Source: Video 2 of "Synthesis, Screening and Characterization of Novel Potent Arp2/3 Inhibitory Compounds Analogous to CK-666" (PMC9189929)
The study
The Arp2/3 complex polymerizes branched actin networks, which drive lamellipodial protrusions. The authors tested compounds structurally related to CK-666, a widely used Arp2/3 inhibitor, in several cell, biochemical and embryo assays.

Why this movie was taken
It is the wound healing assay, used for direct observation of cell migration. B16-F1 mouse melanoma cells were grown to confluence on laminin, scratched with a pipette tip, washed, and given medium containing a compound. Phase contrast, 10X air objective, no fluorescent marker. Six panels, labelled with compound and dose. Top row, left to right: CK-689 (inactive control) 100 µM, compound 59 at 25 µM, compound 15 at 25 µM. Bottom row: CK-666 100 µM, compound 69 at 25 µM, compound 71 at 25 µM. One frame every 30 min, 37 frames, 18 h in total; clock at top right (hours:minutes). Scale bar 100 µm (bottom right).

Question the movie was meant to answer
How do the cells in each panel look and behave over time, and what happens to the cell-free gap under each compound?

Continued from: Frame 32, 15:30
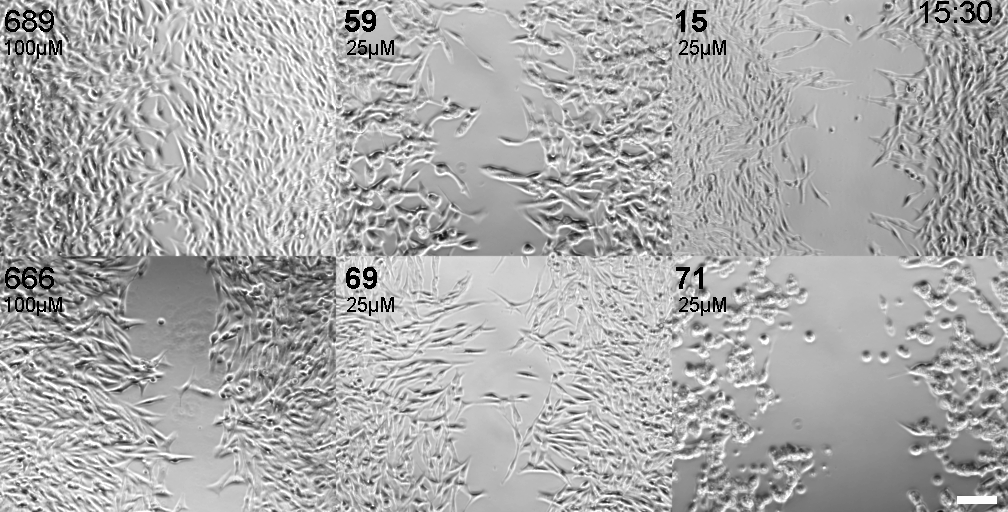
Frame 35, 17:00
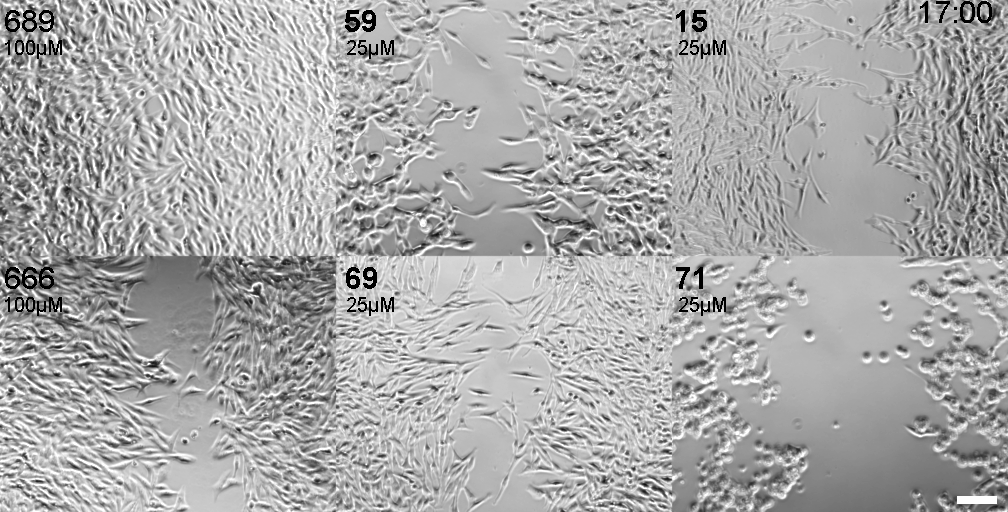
The control cells have almost sealed the wound. In CK-689, edge cells close the remaining laminin pockets from their sides, leaving one clear opening about 40 µm across and smaller slits beneath it. A few phase-bright round cells appear along the seam, probably dividing, so proliferation may add to crawling here. Cells in the bridge still fan toward the opposite edge, a trace of leader-driven closure.

CK-666's upper gap remains about 200 µm wide, with the same concave edges. Lower down, cells gain about 25 µm in 1.5 h and the remaining gap there is roughly 95 µm, so the contrast with control now strongly supports impaired but continuing migration, although Arp2/3 activity itself is not seen.

Compound 69's spindles now cross the upper gap in several places, while pockets remain below. Compound 15 forms a loose chain across its upper gap, with contact by about 16:30, but stays open below it. In 59, the long leader gains no ground, and its gap persists while a thin process from the other side stretches toward a different cell.

Compound 71's edge processes mostly shorten or disappear, leaving rounded clumps, and its gap widens again: adhesion loss or toxicity explains this better than selectively slowed migration.

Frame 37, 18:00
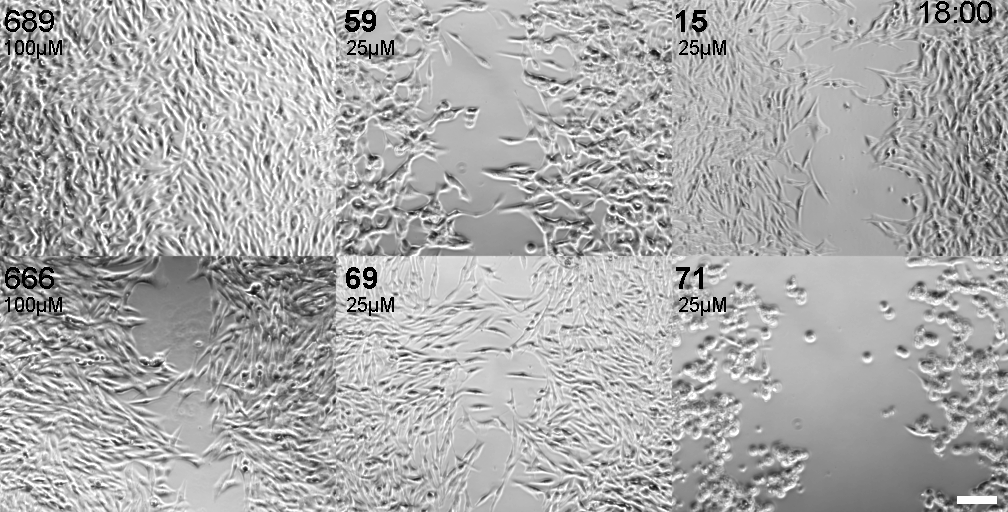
The control cells have now all but sealed the wound. In CK-689 the last clear opening shrinks by 17:30 and by 18:00 only slits narrower than a cell length remain, as neighbours crawl in from its sides. Cells still converge faintly where a bridge first crossed, but otherwise the two fronts have merged into continuous cover.

CK-666 cells are slowed rather than stopped. A spindle now crosses the middle of the gap and cells below nearly meet, while at the very top a margin extends inward. The curved stretch between stays about 180–200 µm wide, and about a quarter of the original gap is still bare. This fits impaired branched-actin protrusion, with residual Arp2/3 or formins perhaps sustaining slow movement.

Compound 69 keeps its bridges and pockets; 15 stays open below its loose chain. Compound 59's long leader stays short of the opposite cells; lower down, a thin process from one side comes close to touching a different cell, and most of the gap remains. All three lag the control, but migration alone cannot show that Arp2/3 was hit.

In 71, a round cell leaves a row in the gap, consistent with poor attachment; its failed closure is best explained by adhesion loss or toxicity.

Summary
B16-F1 cells close this wound mainly as loosely connected individuals: actin assembly extends the front, adhesions grip laminin, and the rear retracts. Division probably helps. Compact cells respread by about 01:00 and began entering the gaps by 02:30. In CK-689, leaders advanced and followers filled in behind them. The gap, about 390 µm wide at first, was about 220 µm by 08:00, bridged by 13:30 and all but sealed at 18:00; it closed at about 23 µm/h until 08:00 and 28 µm/h from then to 14:00. CK-666 nearly kept pace on average until 08:00 (19 µm/h), helped by stray cells in its gap, although its upper part lagged from about 05:00. It then slowed to about 12 µm/h; at 18:00 spindles crossed its middle, but the upper gap was still about 180–200 µm wide.

Compound 59 advanced fastest at first, slowed after about 09:30 and stopped by 15:00. Compound 69 cells became long spindles that closed in steadily, bridged the gap and left pockets. Compound 15 advanced slowly and steadily, about 15 µm/h throughout, with a loose chain crossing its upper gap late. Compound 71 cells spread and narrowed their gap by about 80 µm by 04:00, much like the control, but stalled by 05:00. Their sheet was opening by 08:00, and they later rounded and clumped.

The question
Partly answered. The 14:00 and 18:00 frames show that CK-689 cells close the gap while CK-666 cells remain attached and elongated but leave about a quarter of it bare. The paper's companion movie repeats this contrast at the same doses: control closed, CK-666 about 40% open at 18 h. Compounds 15, 59 and 69 also leave gaps: about 40% of the starting width in 15, a third in 59 and a fifth in 69. In 71 the gap persists and finally widens, with rounded, clumped cells, so adhesion loss or toxicity explains it better than selective inhibition of migration. At 100 µM in the companion movie, 59, 15 and 71 all round up and detach, so toxicity may contribute at 25 µM too. Starting widths differ, each condition is one field, and doses are unequal. Lamellipodia and Arp2/3 activity are not seen, so the target remains unproven.

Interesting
Compound 59 has a delayed effect. Its gap halves by 08:00, at least matching the control, then closes at less than half that rate and stops, while its sheet opens to about the degree seen in 71 at 08:00. At 100 µM its cells round and clump. Slow toxicity or weakening adhesion is plausible; confidence in the slowdown is high, in the cause low. Viability dyes, paxillin imaging and washout at 8 h would test this.

CK-666's lagging margin forms smooth concave arcs with cells lying along it, and smooth edges with aligned cells recur in the companion movie. Contractile actin bundles may dominate when branched protrusion is weak, but crowding could also align the cells. Arp3-depleted fibroblasts keep their speed but lose direction and fail to close wounds (PMC7882613), so poor persistence could contribute as well. Confidence is moderate to low. F-actin and phospho-myosin staining, or low-dose blebbistatin, and single-cell tracking would help.

Compound 69 cells become exceptionally long spindles yet bridge the gap. Formin-driven protrusion or poor rear release could explain this; fibroblasts lacking the WAVE complex can also become elongated and move with a single thin pseudopod (PMC7407199). At 100 µM, 69 cells stay spread but their gap barely closes, unlike the rounding analogs. Confidence in the shape is high, in the mechanism low. Single-cell tracking, formin inhibition and Arp2/3-deficient cells would separate these explanations.

